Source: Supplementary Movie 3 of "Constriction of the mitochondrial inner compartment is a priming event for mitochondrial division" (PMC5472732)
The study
The authors film mitochondria in cultured rat cortical neurons and other cells, and ask how the inner and outer mitochondrial compartments behave in relation to mitochondrial division.

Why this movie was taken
It compares two mitochondrial compartments imaged at the same time. Rat cortical neurons (4 days in vitro) were transfected with DsRed-mito (red, mitochondrial matrix), hTom20-GFP (green, outer mitochondrial membrane, OMM) and DN-Drp1, a GTPase-defective mutant that inhibits the division protein Drp1. Live laser-scanning confocal imaging at 37°C and 5% CO2; each frame is a projection of four Z-sections, taken every 10 s for 10 min (clock printed, 0 to 600 sec). Top row, left to right: Matrix, OMM, Merge. Bottom row: graphs of the signal intensity of each marker, overlaid under Merge; the trace colours under Matrix and OMM are not the same in all frames, and this is not explained. No scale bar is visible.

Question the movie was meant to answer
How do the matrix and the outer membrane of the same mitochondrion each look over time, and do they behave alike or differently?

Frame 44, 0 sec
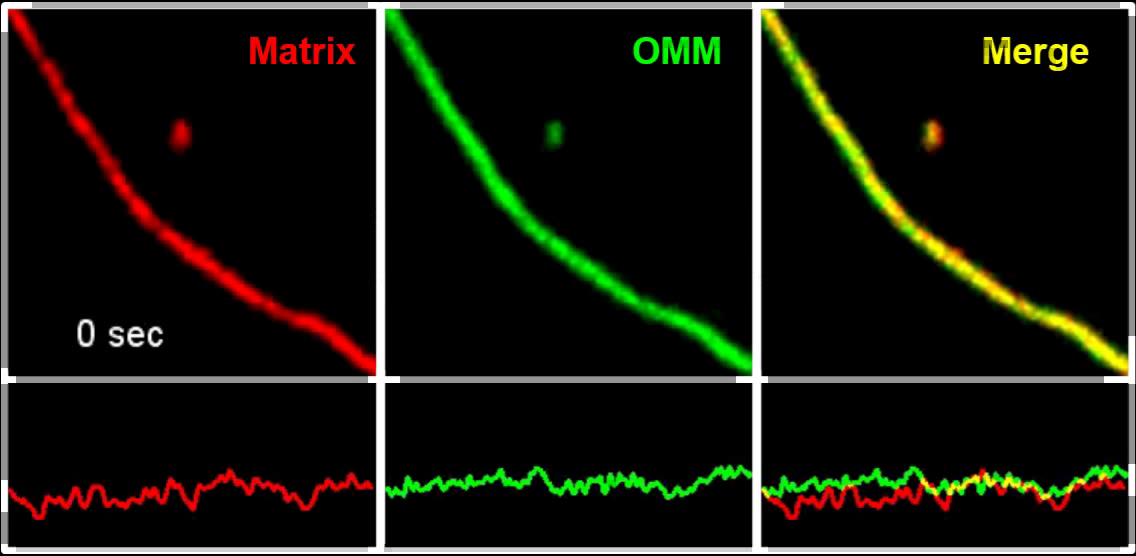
A mitochondrion is a tube within a tube: the inner membrane encloses the matrix, which holds the mitochondrial DNA and metabolic enzymes, and the outer membrane wraps the whole. Division normally has to sever both membranes. Drp1, a GTPase recruited from the cytosol, assembles around the outer membrane and uses GTP hydrolysis to constrict it. This neuron expresses GTPase-defective Drp1, which in other work blocks scission and lets ongoing fusion build very long mitochondria. With outer division suppressed, the experiment can ask whether the inner compartment still changes shape on its own. DsRed-mito reports the matrix, and so only indirectly the inner membrane around it; hTom20-GFP reports the outer membrane.

At the start, the neuron holds one long, apparently unbroken mitochondrion that runs out of view at both ends, as expected if Drp1 is inhibited, probably along a neurite. Matrix and outer membrane follow the same path. hTom20-GFP is about equal in the two arms on either side of the bend, but DsRed-mito is about a quarter weaker in one arm and dips in places to little more than half of its surroundings. The inner compartment is therefore already less even than its sleeve, though neither is clearly interrupted; light microscopy could miss a very narrow gap. A short, separate mitochondrion nearby also carries both markers. It could predate the Drp1 block or be part of a tubule outside the imaged planes.

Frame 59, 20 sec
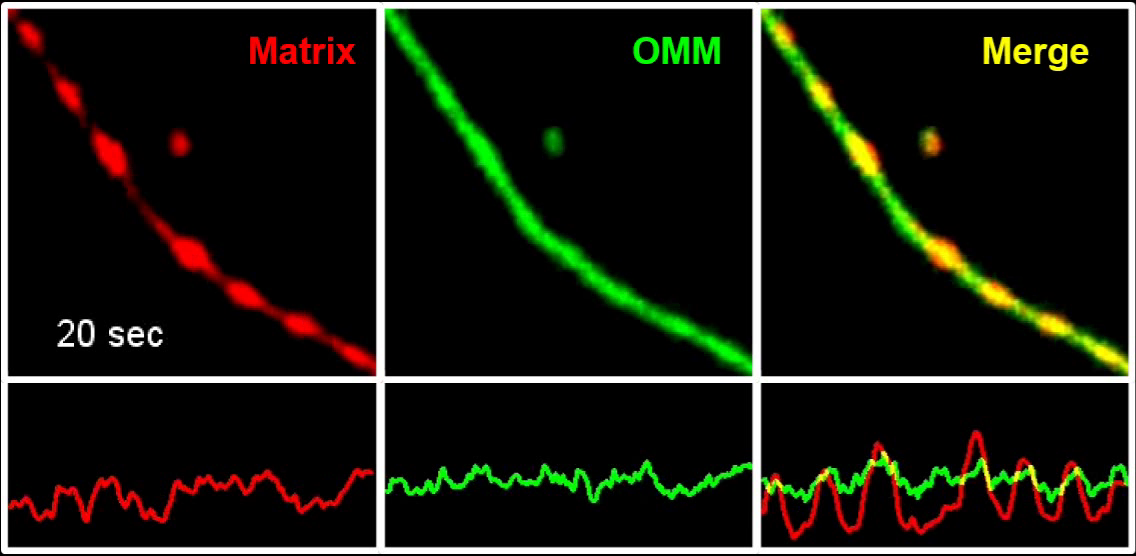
The inner compartment constricts at many sites almost at once while the outer membrane stays a continuous sleeve. At 10 sec the matrix has begun to thin at several sites; by 20 sec these have deepened, another has appeared, and DsRed-mito has gathered into seven beads, so most of the change took 10 sec or less. Matrix peaks rise as the troughs fall while the total DsRed signal drops by less than a tenth, which indicates that matrix was squeezed from narrowing segments into neighbouring bulges. Bleaching or focus loss would not do this. hTom20-GFP rises only modestly at the beads, mostly by a quarter to a third, and falls little between them, where matrix drops far more.

Faint matrix threads still join several beads, so this is constriction, not proven inner-membrane scission. Because the outer tube does not pinch in step, Drp1-driven constriction is an unlikely cause. Probably an internal process acts, perhaps calcium entry with ion and water shifts that swell the matrix: in other cells calcium influx can bead mitochondria within seconds without the division machinery (PMC13627768). Neither calcium nor swelling is measured here. Laser exposure is another possible trigger, since it beads mitochondria reversibly in Drp1-depleted fibroblasts stained with red dyes (PMC11853634).

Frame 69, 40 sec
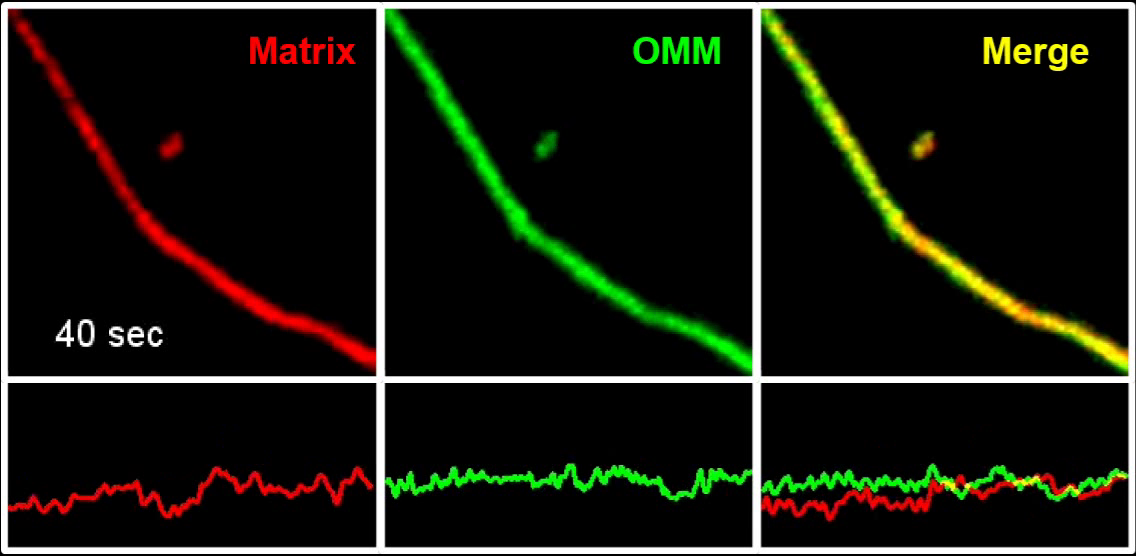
The inner compartment relaxes as quickly as it constricted. By 30 sec the DsRed-mito beads have spread back into a nearly even column, so most of the recovery took 10 sec or less. A thin, matrix-poor stretch remains near the bend, where the longest narrowed segment had been, and it refills by 40 sec. In the merged profile the tall peaks and deep troughs are gone, although matrix stays somewhat lower in one half of the tubule. hTom20-GFP remains continuous throughout, so the outer membrane again takes no visible part.

Such fast refilling supports redistribution of matrix and argues against bleaching or lasting damage. The simplest reading is that the necks stayed open and the inner membrane was never cut. If some were severed, inner-membrane fusion would have had to rejoin them within seconds, which these frames cannot exclude. Whatever drove the constriction was transient: probably a brief ion flux that the mitochondrion then reversed, letting the inner membrane re-expand inside its intact sleeve.

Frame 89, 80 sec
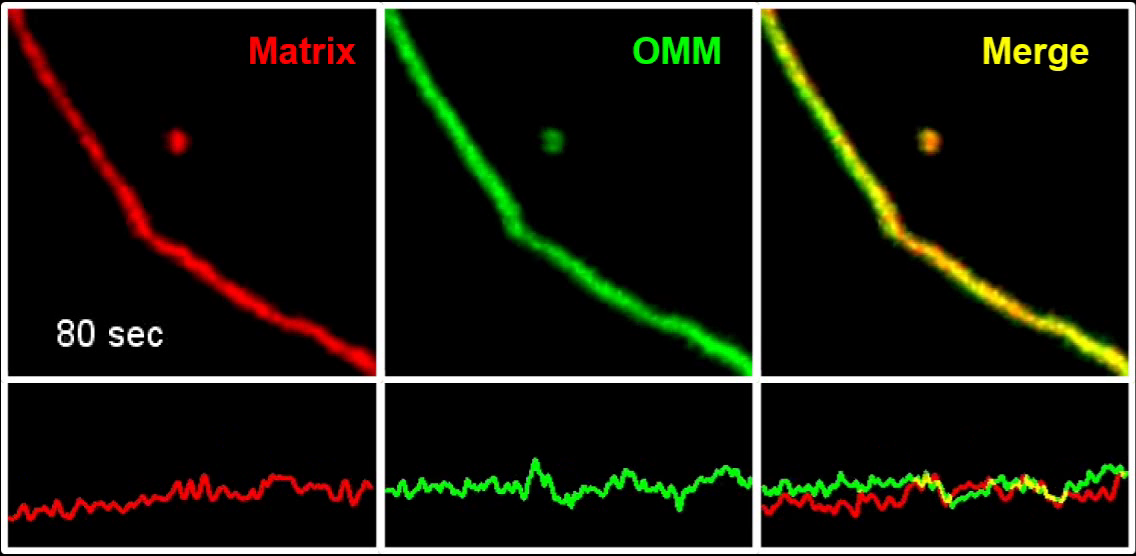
The inner compartment stays relaxed after its first constriction: over these 40 sec the matrix remains a continuous column, and its small notches shift or fade between time points without developing into beads. The constriction was therefore a discrete episode followed by a quiet period, and the inner membrane shows no lasting damage at the sites that had narrowed. DsRed-mito is still about a quarter or more weaker along one arm, where hTom20-GFP is as strong as in the other, so the inner compartment is probably narrower in that arm, or its matrix less densely labelled, rather than the whole tubule being thin or out of focus.

The mitochondrion does change shape as a whole. By 70 sec its bend has sharpened into a kink, and matrix and outer membrane turn the corner together. This is probably cytoskeletal pulling or movement of the neurite, which carries both compartments, unlike the earlier beading, which involved mainly the inner one. A small hTom20-GFP peak appears at about this time, probably from outer membrane crowding at the kink, but the sleeve remains unbroken.

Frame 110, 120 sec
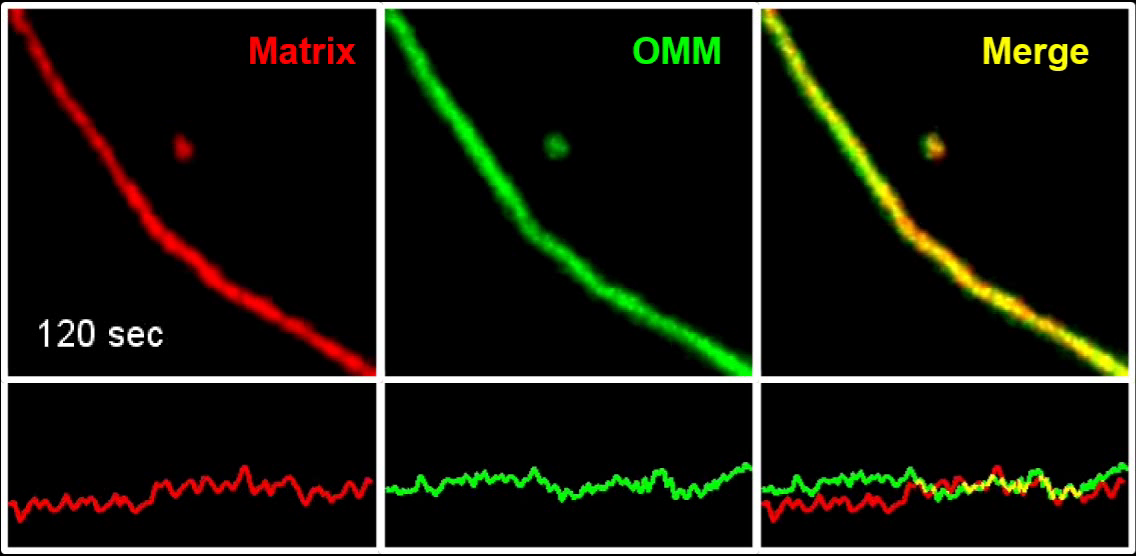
The inner compartment stays relaxed for another 40 sec while the mitochondrion loses its kink as a whole. The sharp corner persists to 100 sec, then opens into a smooth curve by 110 sec, with matrix and outer membrane following the same path. The tubule is evidently flexible and was probably bent and released by the cytoskeleton or by movement of the neurite; neither is visible here.

At 100 sec DsRed-mito weakens just past the kink and at one site farther along that arm, but hTom20-GFP also dips there and both recover by 110 sec. A shared dip points to local thinning or a brief shift in focus, unlike the earlier beading, in which mainly the matrix pinched. At 110 sec DsRed-mito falls by about half at one site in the matrix-poorer arm, just before the bend, while hTom20-GFP dips only slightly; the matrix refills by 120 sec. That fits a brief narrowing of the inner membrane at a single place. No new row of beads has begun.

The hTom20-GFP peak vanished while the kink was still sharp, which weakens my earlier suggestion that outer membrane was crowded there.

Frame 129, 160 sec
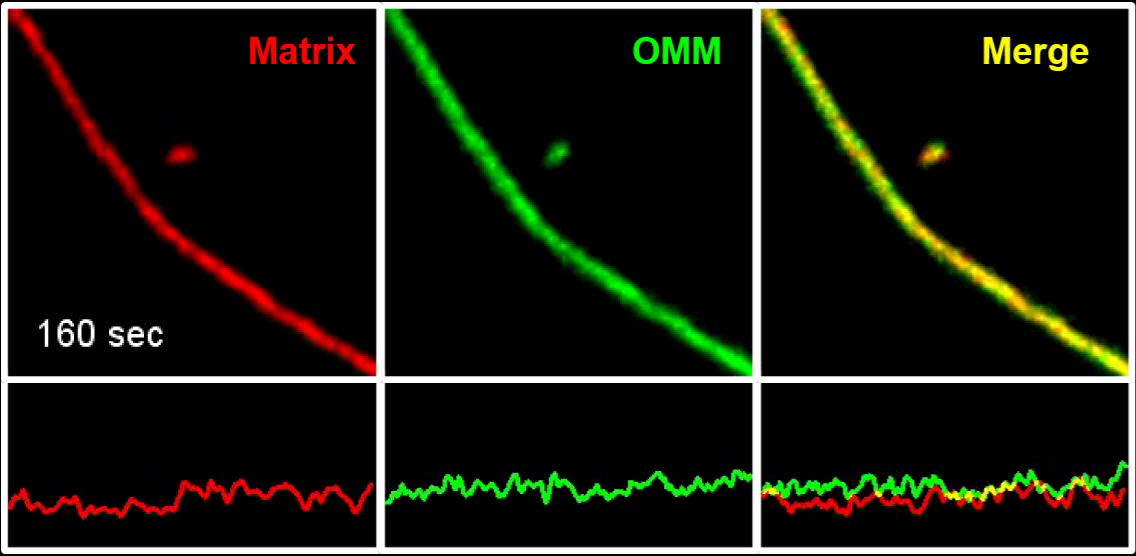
The inner compartment remains at rest for another 40 sec: matrix runs as a continuous column inside an unbroken outer membrane, and the small dips in DsRed-mito shift between time points without growing into beads. More than 100 sec of quiet since the first constriction shows that inhibiting Drp1 does not hold the inner membrane constricted; a further trigger, still unidentified, is probably needed.

DsRed-mito stays weaker along one arm and rises in a fairly abrupt step near the bend, steepest at 150 sec and smaller at 160 sec, whereas hTom20-GFP is about equal in both arms. The inner compartment may be narrower on the weak side, or matrix exchange past the bend may be restricted; neither is resolved here.

The remaining angle smooths out by 140 sec, with both compartments bending together. The short mitochondrion nearby changes from round to oblong by 150 sec, probably by turning or stretching.

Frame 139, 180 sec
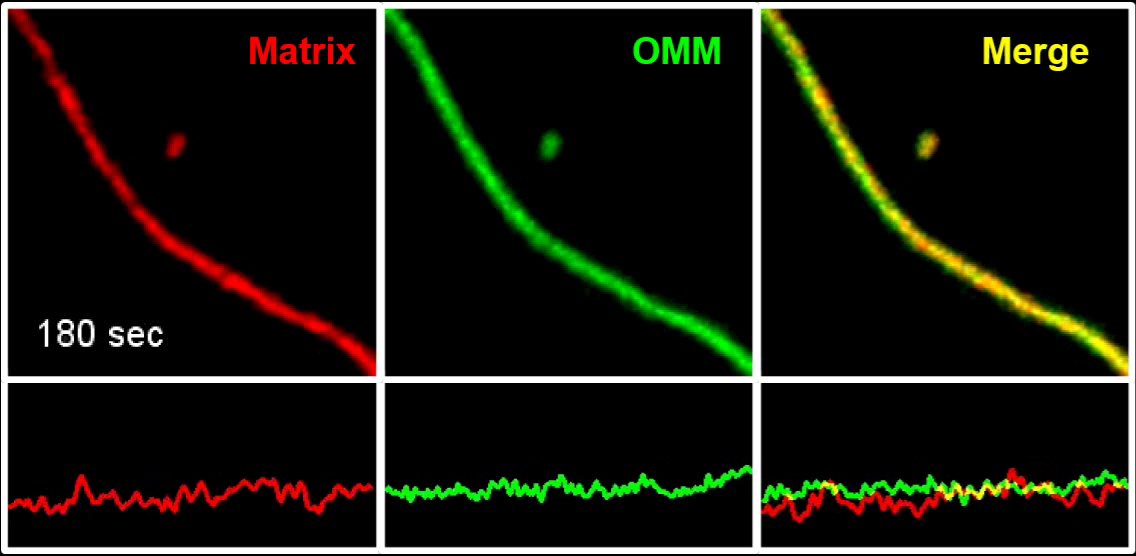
The inner compartment stays at rest for another 20 sec, with matrix continuous inside an unbroken outer membrane. By 180 sec DsRed-mito is slightly patchy in the weaker arm, with one small peak and shallow dips, while hTom20-GFP is smooth there. This is far weaker than the beading at 20 sec, so I would not call it a new constriction.

The boundary near the bend persists: relative to outer membrane, matrix still rises by roughly a quarter to a half over a short stretch of the tubule at 170 and 180 sec. A difference this lasting along a continuous tube suggests that the inner compartment is held narrower in one arm, or that matrix mixes slowly past the bend. Cristae could restrict mixing, but they are not resolved.

The mitochondrion keeps flexing as a whole: its other arm gains a second, gentle curve, and both compartments follow it, again probably through the cytoskeleton or neurite movement. The short mitochondrion rounds up at 170 sec and lengthens along a different axis by 180 sec, which favours turning over stretching.

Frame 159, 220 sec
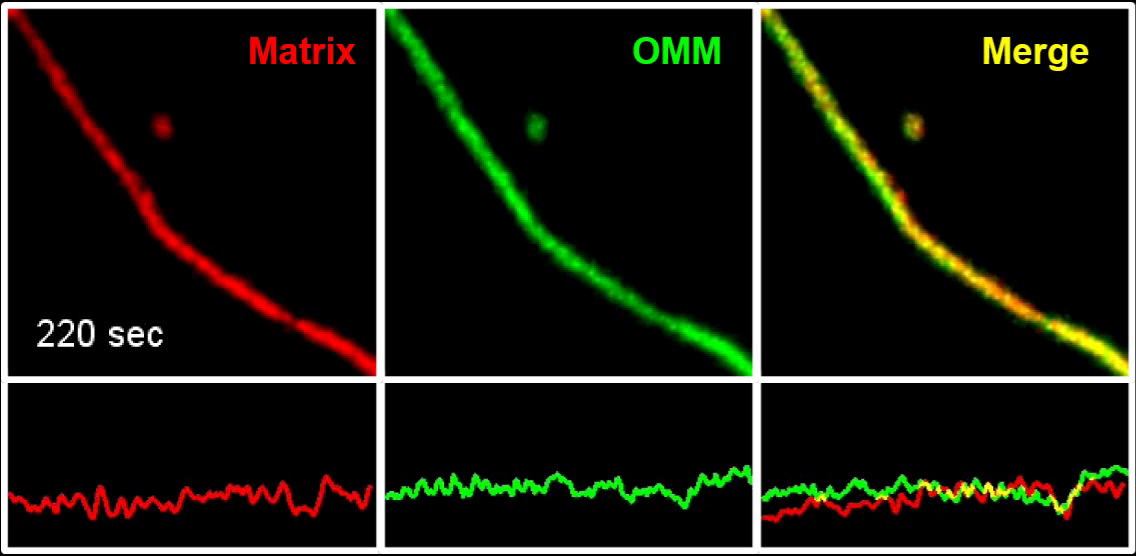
The inner compartment narrows briefly at one site, then a different site thins in both compartments together. At 190 sec DsRed-mito falls to about 40% of its surroundings in the matrix-poorer arm just before the bend, while hTom20-GFP stays nearly level; the matrix partly refills by 200 sec and the notch is gone by 210 sec. Its depth is comparable to the milder troughs at 20 sec, but it is single. It is probably a local constriction of the inner membrane, close to where the matrix changes level along the tubule.

In the other arm, a weak point forms where the tubule curves a second time. The outer membrane starts to dip there at 190 sec, and by 220 sec both markers drop at the same place, though neither is interrupted. A shared dip suggests the whole tubule is stretched thin or tilted out of the imaged planes. Residual Drp1 activity could also pinch it, but nothing here shows scission.

The main bend sharpens again by 220 sec, with both compartments following, so the mitochondrion is still being flexed as a unit.

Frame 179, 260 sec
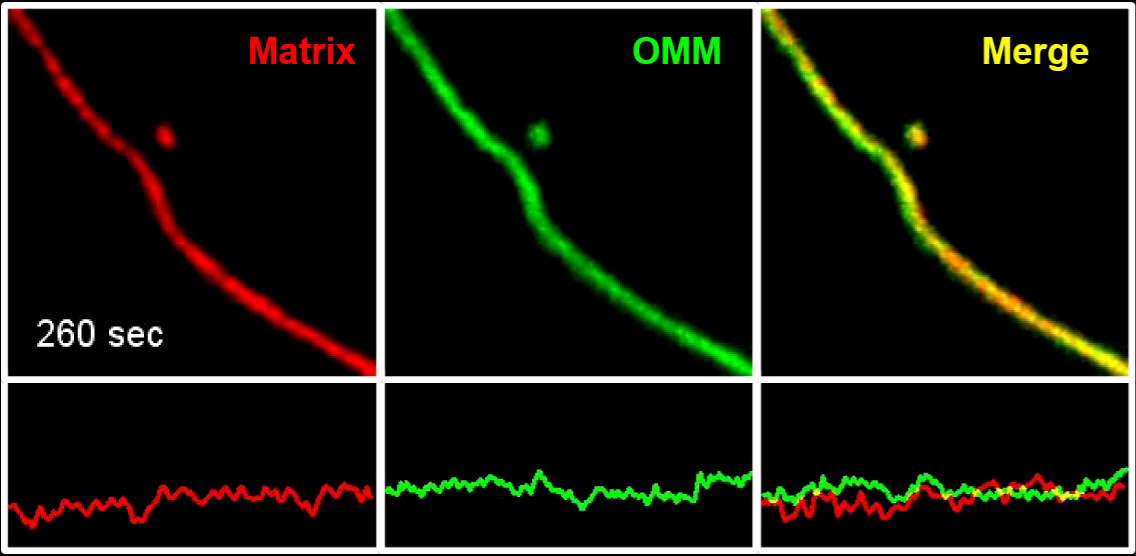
The mitochondrion loses its weak point without dividing. Both markers still dip there slightly at 230 sec, the matrix more than the outer membrane, and the dip becomes mild by 240 to 260 sec. Such recovery favours a passing stretch or tilt of the whole tubule over a Drp1-type pinch on its way to scission.

In the matrix-poorer arm the tubule buckles into an S: a second bend appears at 230 sec and deepens to 260 sec, with both compartments following it. This is probably compression or sideways pulling through the cytoskeleton or neurite.

At 250 sec DsRed-mito falls to about half of its surroundings just before this new bend, close to where it narrowed at 190 sec, while hTom20-GFP stays continuous and even peaks a little near the bend. The trough is shallower at 260 sec. The inner compartment may be narrowing where the tubule flexes, or this stretch may be predisposed to constrict; one site is not a second beading episode.

The short mitochondrion meanwhile moves toward the tubule, from about three tubule widths away at 220 sec to little more than one by 260 sec.

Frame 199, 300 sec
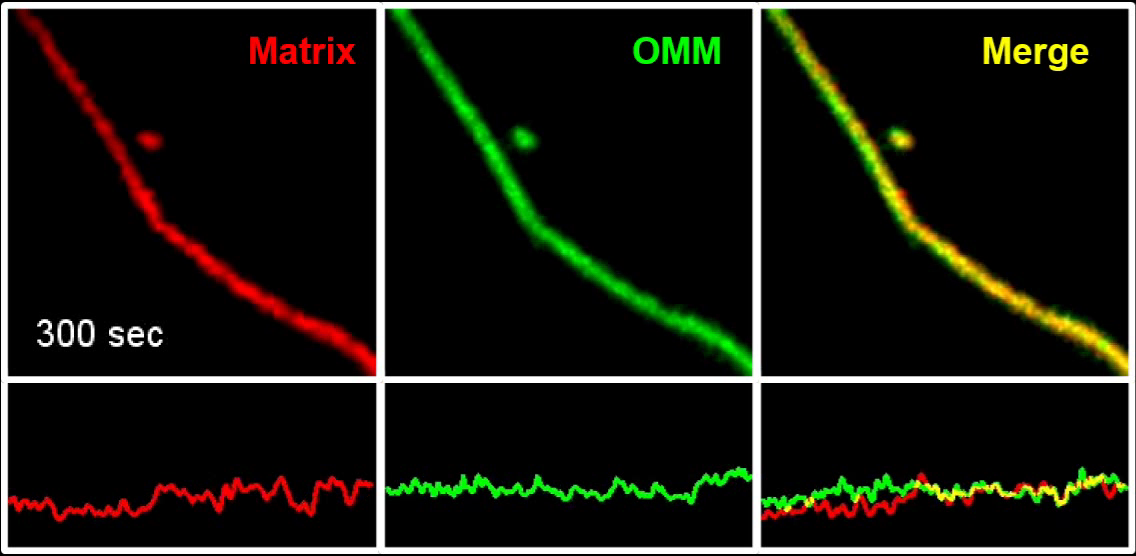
The inner compartment returns to an even column without a second constriction. The matrix thinning near the S bend fades by 270 sec; DsRed-mito is still slightly patchy in the matrix-poorer arm through 280 sec, then smoother by 300 sec, with no deep troughs. This weakens my suggestion that flexing was narrowing the inner compartment: the S bend partly re-forms at 290 sec, yet no beading follows. Bending alone is evidently not a sufficient trigger.

The S bend relaxes by 280 sec, returns weakly at 290 sec and is gone by 300 sec, leaving one kink, while a new gentle curve appears near the far end of the other arm. Both compartments follow each shape, as expected for fluctuating cytoskeletal or neurite forces on a flexible tubule. Near that new curve both markers dip slightly at 300 sec, which fits whole-tubule thinning or tilt.

The short mitochondrion closes to less than one tubule width. At 270, 280 and 300 sec a faint hTom20-GFP strand bridges the gap, with almost no DsRed-mito in it; at 290 sec, with the gap about as wide as at 300 sec, it is nearly absent. This could be a thin outer-membrane tether or a glancing contact. With no matrix passing through it, fusion is not shown.

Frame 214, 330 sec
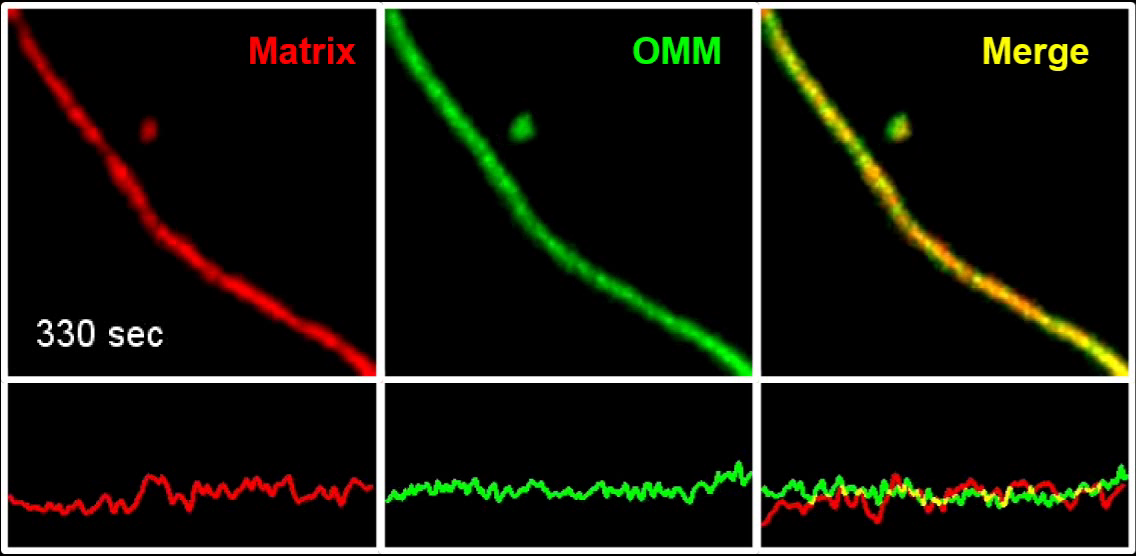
The inner compartment narrows locally again while the outer membrane nearly keeps its width. At 310 sec DsRed-mito falls to about half of its surroundings in the matrix-poorer arm, shortly before the bend, while hTom20-GFP there dips only slightly. By 320 sec matrix has largely refilled this stretch and gathers into a brighter segment next to the bend; by 330 sec a narrow trough, again about half depth, lies just before that segment without a comparable outer-membrane dip. A trough beside a peak suggests matrix shifting along the tube, probably as the inner membrane narrows, though uneven matrix could look similar. It is one site, far from the many beads at 20 sec, but it lies in the same stretch that narrowed at 190 and 250 sec, so something local may favour constriction here.

The kink opens into a smooth curve by 320 sec, so this narrowing does not accompany sharper bending. The gentle curve in the other arm also flattens, and the shared dip there fades, consistent with passing thinning or tilt. The short mitochondrion keeps reorienting, stays within about one tubule width through 320 sec without a clear strand, and begins to move away by 330 sec.

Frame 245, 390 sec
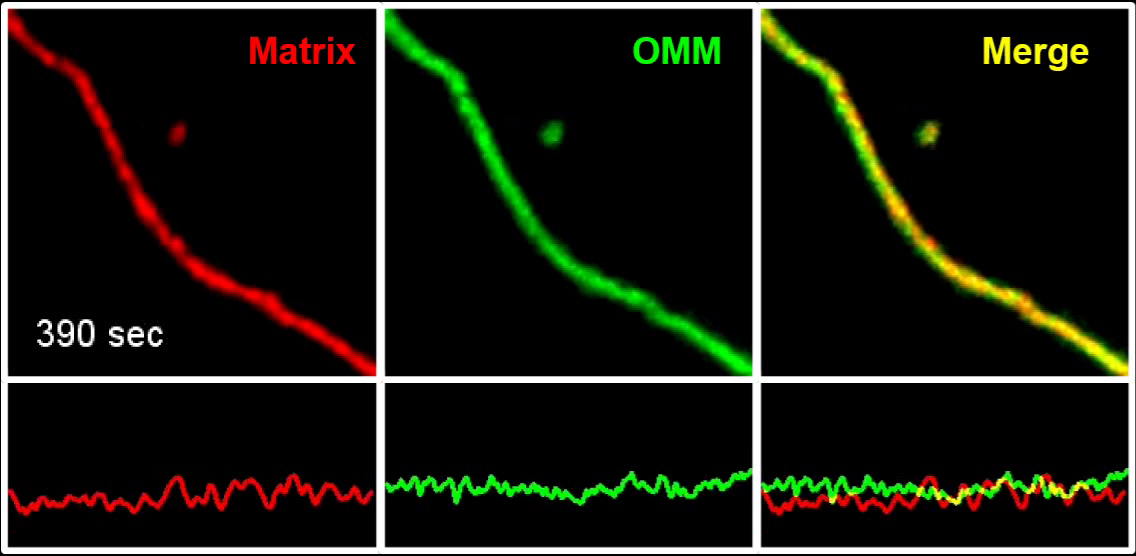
The inner compartment stays free of beading for another 60 sec, while the whole mitochondrion is displaced and bent. The narrow matrix trough before the bend is still present at 340 sec and has faded by 350 sec, but at 360 sec DsRed-mito again falls to about half of its surroundings there while hTom20-GFP stays level, and it recovers by 380 sec. This stretch evidently narrows and refills repeatedly without the constriction spreading; a local feature such as a contact with another organelle could mark it, but none is labelled. By 390 sec DsRed-mito is modestly patchy around the main bend, with no row of beads like that at 20 sec. hTom20-GFP remains continuous.

The main curve slides along the tubule toward the matrix-richer arm. From 370 sec the matrix-poorer arm bends near its far end, and by 390 sec this becomes a sharp kink, with a small jog in the other arm. Both compartments follow, probably under cytoskeletal or neurite forces. Neither new bend has triggered beading, further evidence that bending alone is insufficient.

The short mitochondrion moves well away from the tubule and turns; its markers separate briefly at 380 sec, perhaps because it moved during acquisition.

